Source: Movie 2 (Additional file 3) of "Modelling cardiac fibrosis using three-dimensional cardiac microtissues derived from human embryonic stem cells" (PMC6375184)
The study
The authors differentiate H9 human embryonic stem cells into cardiomyocytes and mesenchymal stem cells, culture them as three-dimensional spheroids, and test whether these can serve as an in vitro model of human cardiac fibrosis.

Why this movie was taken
It is part of the basic description of spheroids made from cardiomyocytes alone, without mesenchymal stem cells and with no pro-fibrotic treatment mentioned in the caption. About 50,000 single cardiomyocytes were seeded per well in round-bottom, ultra-low attachment 96-well plates and left to aggregate. The caption gives day 14; it does not say from which step the days are counted. Greyscale transmitted-light view, one panel, no fluorescent marker. The large dark rounded body is taken to be the spheroid; the paper does not identify the smaller clumps and particles around it. 128 frames; frame interval and duration are not stated. The scale bar is labelled only "100 pixel", with no micrometre value.

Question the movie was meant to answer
Does a spheroid made only of cardiomyocytes show any spontaneous contractile activity at day 14, and if so, with what pattern over time?

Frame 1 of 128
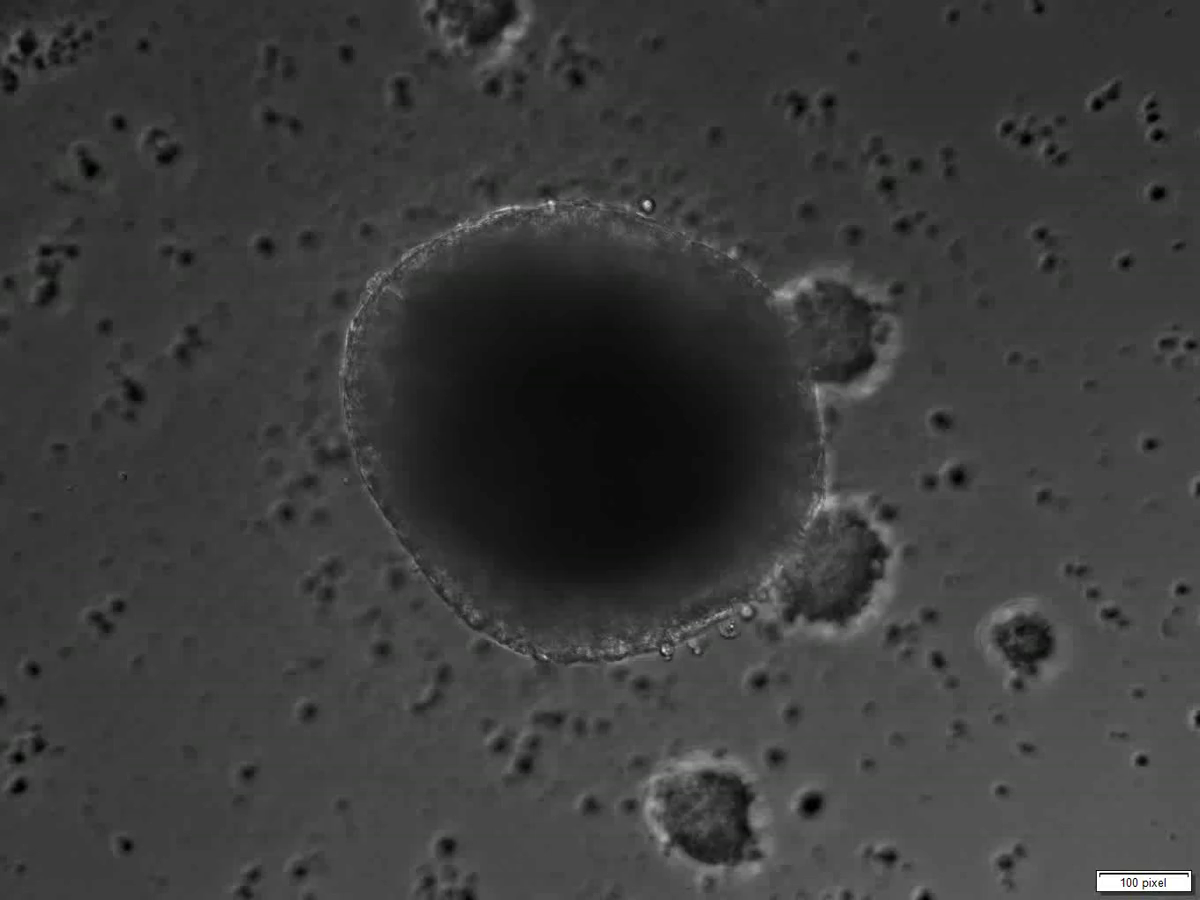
The cardiomyocytes have packed into one compact, smooth-edged microtissue, too thick for transmitted light to pass through its centre, so only the cells at its rim can be made out. The tight, continuous outline suggests that the seeded cells, about 50,000, have bound to one another, probably through N-cadherin junctions, and pulled the aggregate round by their own cortical tension. Two smaller clumps sit against one flank; they may be cell aggregates that never fully merged, but whether they are joined to the main tissue, or contain cardiomyocytes at all, is unknown. The scattered particles and loose clumps are probably dead or unincorporated cells.

In other work, stem-cell-derived cardiomyocytes are immature and often pace themselves: pacemaker currents and calcium cycling from the sarcoplasmic reticulum bring the membrane to threshold, calcium enters and triggers further release, and sarcomeres shorten. Gap junctions pass the action potential from cell to cell, so a well-coupled spheroid contracts as a unit without any nerve or stimulus.

The movie tests whether this one does so, without mesenchymal cells. A single frame cannot tell rest from contraction, so this outline serves only as a reference. A beat should displace the rim and let it return, perhaps tugging the flanking clumps. It need not draw the outline inward: tissue volume is nearly constant, so shortening in one direction must widen another.

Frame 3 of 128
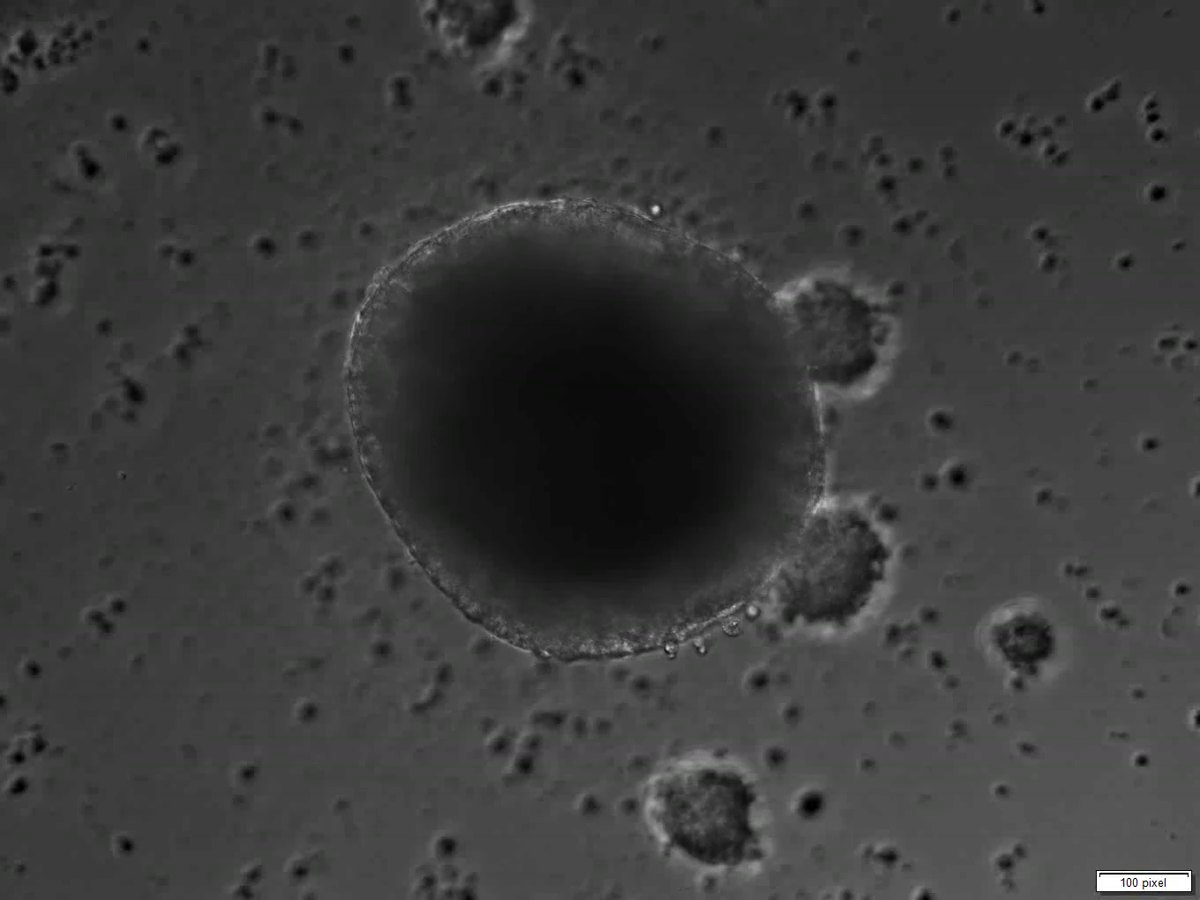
The microtissue is drawing its rim inward and is probably relaxing from a contraction that began before the recording. The free side, opposite the two flanking clumps, moves toward the centre, the upper rim shifts toward the clumps and its round cell sinks, and the bottom edge rises. Small round cells or blebs on both rims ride toward the flank. The surrounding particles stay put and opposite edges move in opposite directions, which rules out drift of the whole field.

Inward movement alone could be either phase. In a companion recording of a spheroid that also contains mesenchymal cells, long pauses make rest obvious, and each beat widens the outline before it falls back. If this tissue behaves the same way, the inward movement is relaxation: calcium is being pumped away, cross-bridges detach and elastic recoil restores the shape. Neither voltage nor calcium is visible here, and only repeated cycles would confirm a beat.

The rim between the clumps hardly moves, so the motion is uneven, perhaps because the tissue is stiffer or anchored there. No clear tug on the clumps can be made out yet.

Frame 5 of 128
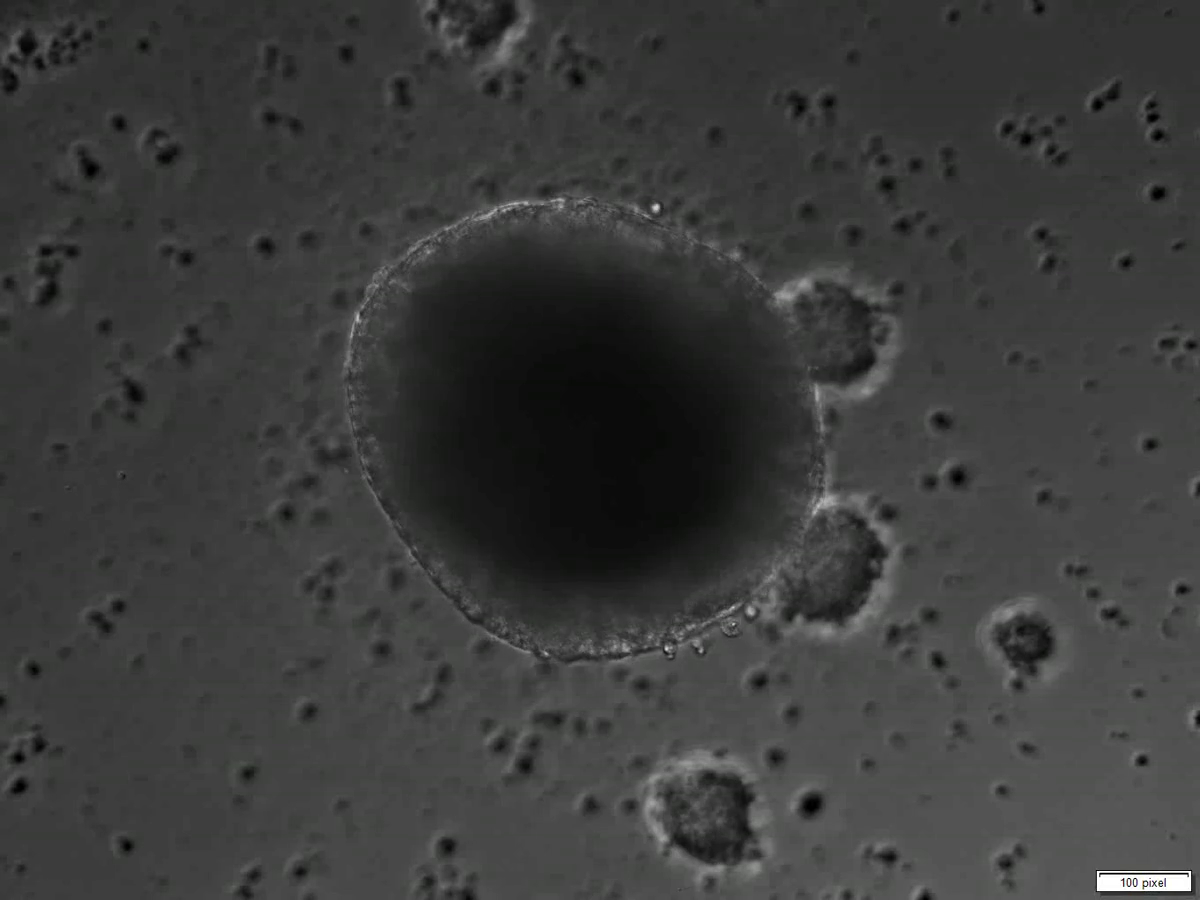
The microtissue has come to rest and is probably starting a contraction. Its rim cells hold the same position in frames 3 and 4, then by frame 5 they begin to move together: the small round cells or blebs beside the lower flanking clump slip toward the free side, the one on the upper rim lifts slightly, and the lower part of the free side starts sliding along the rim toward the bottom. The surrounding particles stay still. A full stop followed by movement at several places at once is what an action potential spreading quickly through coupled cells would produce.

In cardiomyocytes generally, the action potential lets calcium in through L-type channels, this triggers release from the sarcoplasmic reticulum, and cross-bridges then shorten the sarcomeres. That is probably happening here, but calcium is not visible and the first step is so small that it remains provisional. A large, fast stroke next, followed by a slower return, would support it.

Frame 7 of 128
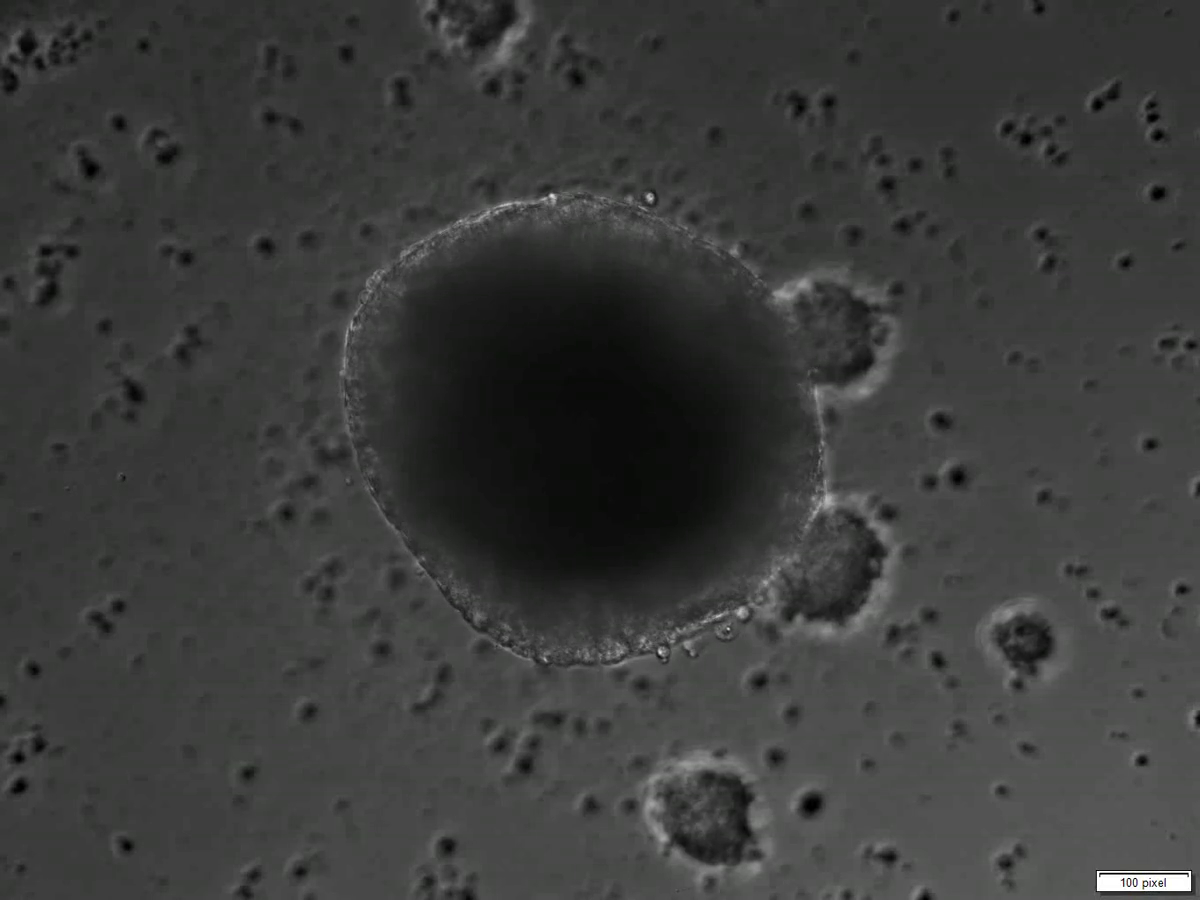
The microtissue is contracting: its upper, lower and free borders move outward together, most of it in a single frame and the rest in the next. The upper rim travels about 2% of the tissue's width and also slides toward the free side. The free side slides down toward the bottom edge, while the small round cells beside the lower flanking clump slide the opposite way to meet it. The lower rim, where these two streams converge, therefore shortens by about 7%, while the upper rim near the clumps lengthens by about 5%.

This pattern fits cardiomyocytes that shorten most strongly along the lower side and stretch weaker or less engaged tissue elsewhere. The whole outline widens, so the tissue probably thins along the viewing axis as well. All borders start at nearly the same time, as expected of cells coupled by gap junctions. The particles stay put and the rim between the clumps barely moves, so this is deformation of the tissue rather than drift or a simple roll. A return to the resting outline would complete a twitch.

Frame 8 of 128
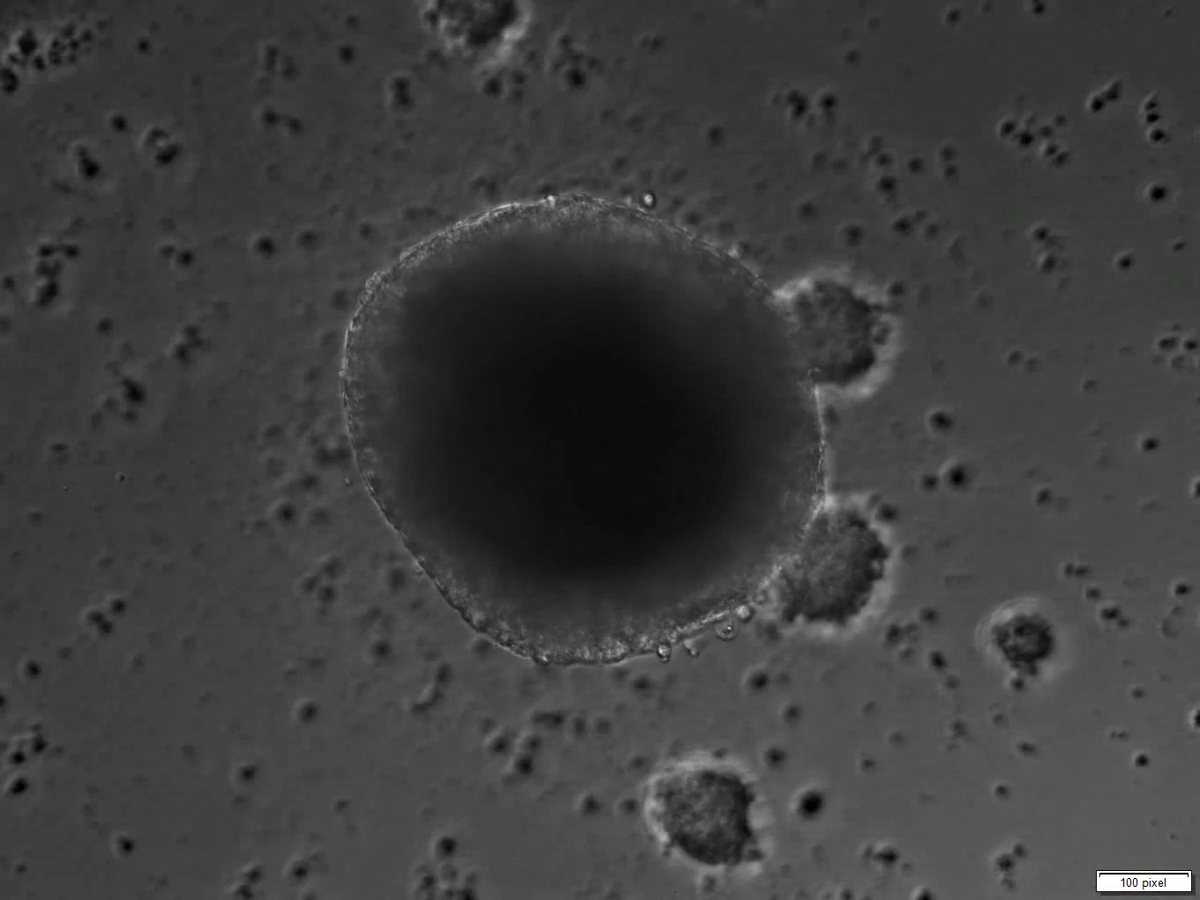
The microtissue has passed its peak and is already relaxing, without settling at the wide position. The upper rim and its round cell sink toward the centre and the bottom edge begins to retract. The upper rim also keeps sliding toward the free side, and the free side is still creeping slightly outward. The borders that left rest together are therefore not returning together.

In cardiomyocytes generally, SERCA is now pumping calcium back into the sarcoplasmic reticulum and the sodium-calcium exchanger is expelling it, so cross-bridges detach. Cells along the upper and lower rims may be losing force first, while those on the free side still hold theirs or are being pulled by their neighbours; uneven stiffness could give the same result. So far the movie supports one twitch, not a rhythm.

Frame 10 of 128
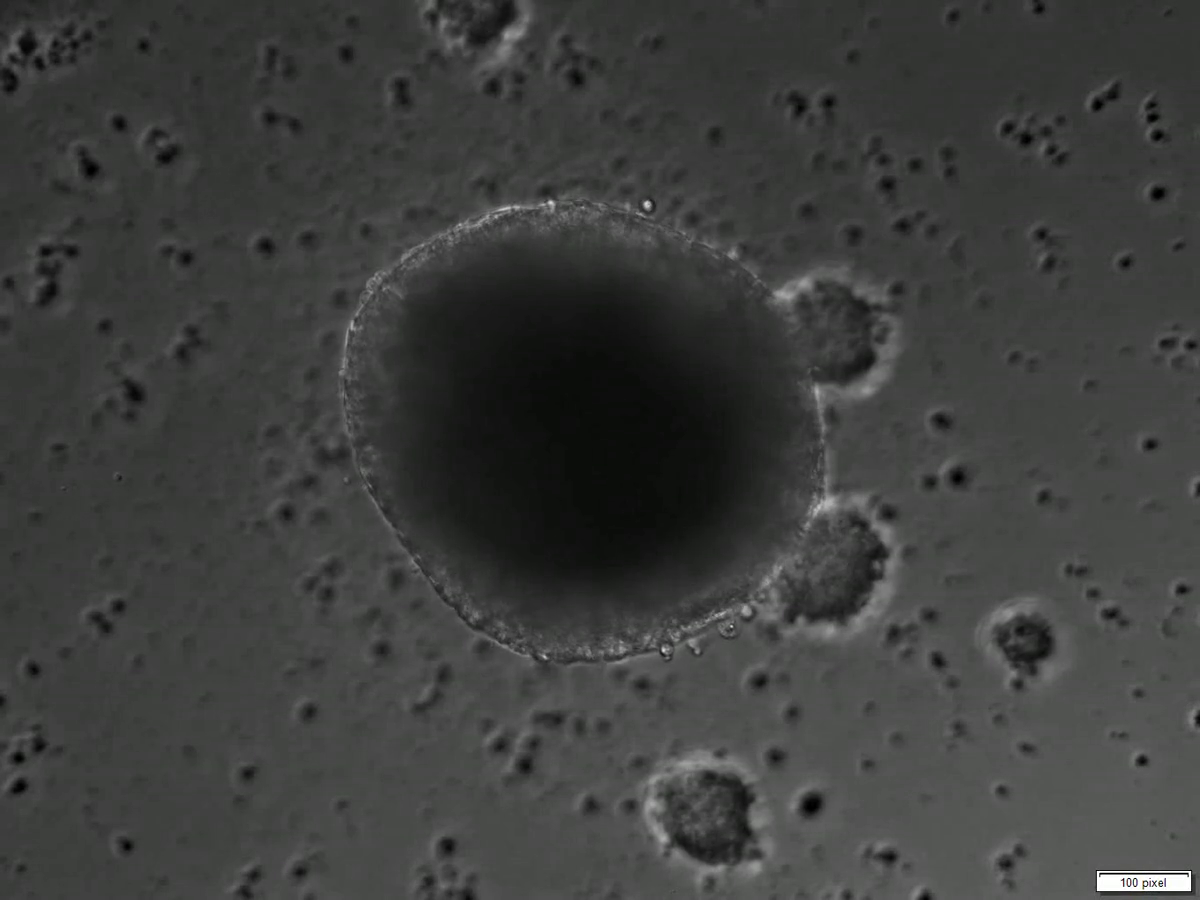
The microtissue is continuing to relax. The round cell or bleb on the upper rim sinks toward the tissue centre in both steps and the surface beneath it follows, while the bottom edge rises and the cells beside the lower flanking clump slip back toward that flank. The lower rim, which had shortened, is lengthening again. The particles stay put, so this is recovery of shape rather than drift.

The free side has barely moved and remains nearly as far out as before. Relaxation is therefore staggered: the upper and lower rims give way first and the free side lags. Calcium removal may be slower there, or the free side may simply be held out until the tissue around it has recoiled; the outline alone cannot tell these apart. Nothing yet suggests a second contraction, because the movement continues in the direction already begun. A full return to rest followed by another fast outward stroke would show a repeated beat.

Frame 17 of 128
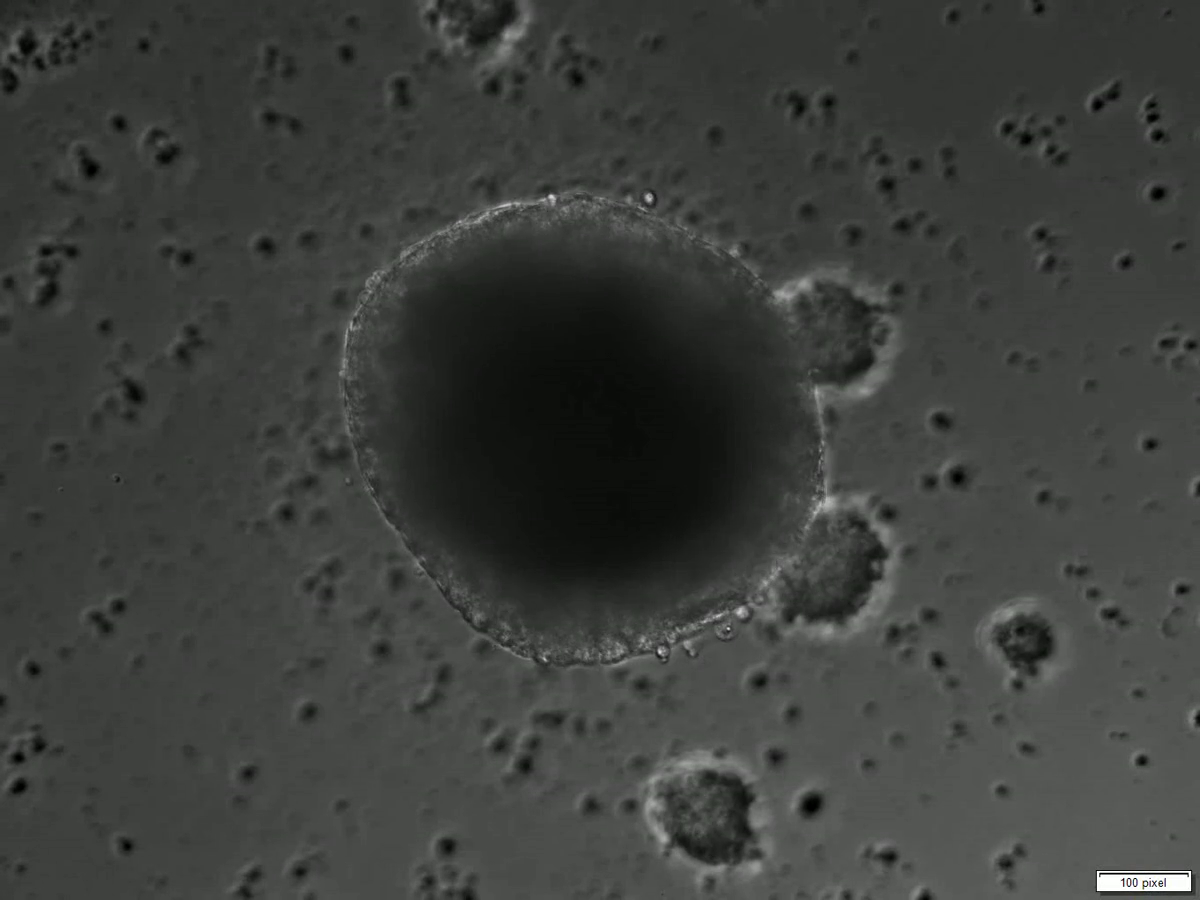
The microtissue has finished relaxing, rested briefly and contracted again, so it now shows two twitches with no reported stimulus. The free side, which had lagged in my last note, drew in over frames 11 to 13, and the outline was back at its resting position by about frame 13. The upper, lower and free borders then began to move outward together in frame 14, travelled most of the way by frame 15 and peaked at frame 16. By frame 17 the tissue is still wide, with the bottom edge just starting to retract.

The second stroke repeats the first: the lower rim shortens by about 7% again and the rest of the outline is stretched. That makes an isolated twitch or an accidental movement unlikely and favours self-paced action potentials, each followed by calcium release and cross-bridge shortening. The start of this contraction comes about nine frames after the first, but two beats cannot establish regularity.

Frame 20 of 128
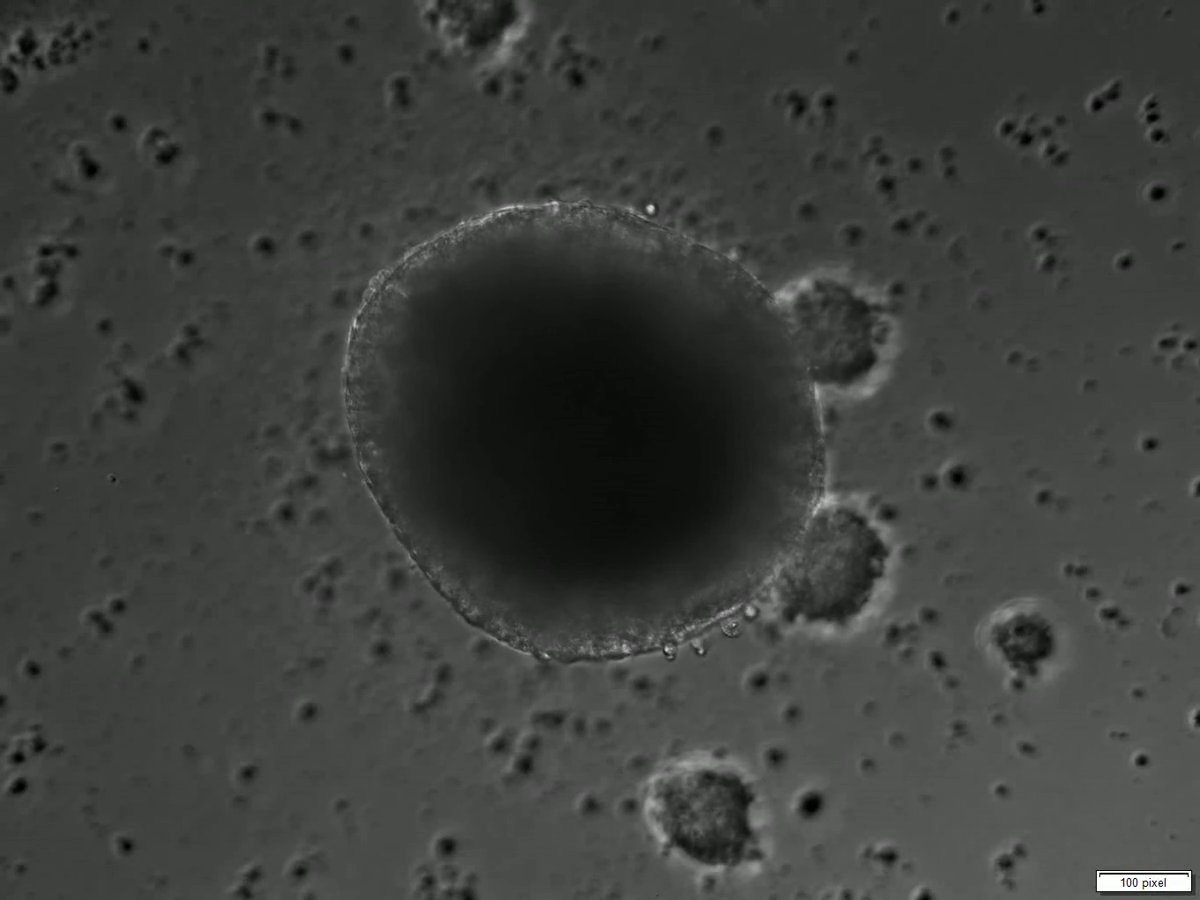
The microtissue is relaxing from its second contraction, in the same staggered order as before. Its upper rim sinks toward the tissue centre at each step, carrying its round cell or bleb, while those beside the lower flanking clump move back toward that flank and the bottom edge rises. The loose particles stay put. The free side holds its outward position until frame 19 and begins to return only in frame 20, mostly by sliding back along the rim.

The return is slower than the outward stroke: the upper rim needed only two or three frames to move out but takes about four to come back. In cardiomyocytes generally, calcium release and shortening are faster than calcium removal and relaxation, so this supports the outward stroke as the active one.

The late free side now recurs, which suggests a stable property of this tissue. Because the outward stroke began on all borders at nearly the same time, the lag belongs to relaxation rather than to slow spread of activation; lasting differences in stiffness, anchorage or calcium removal could cause it.

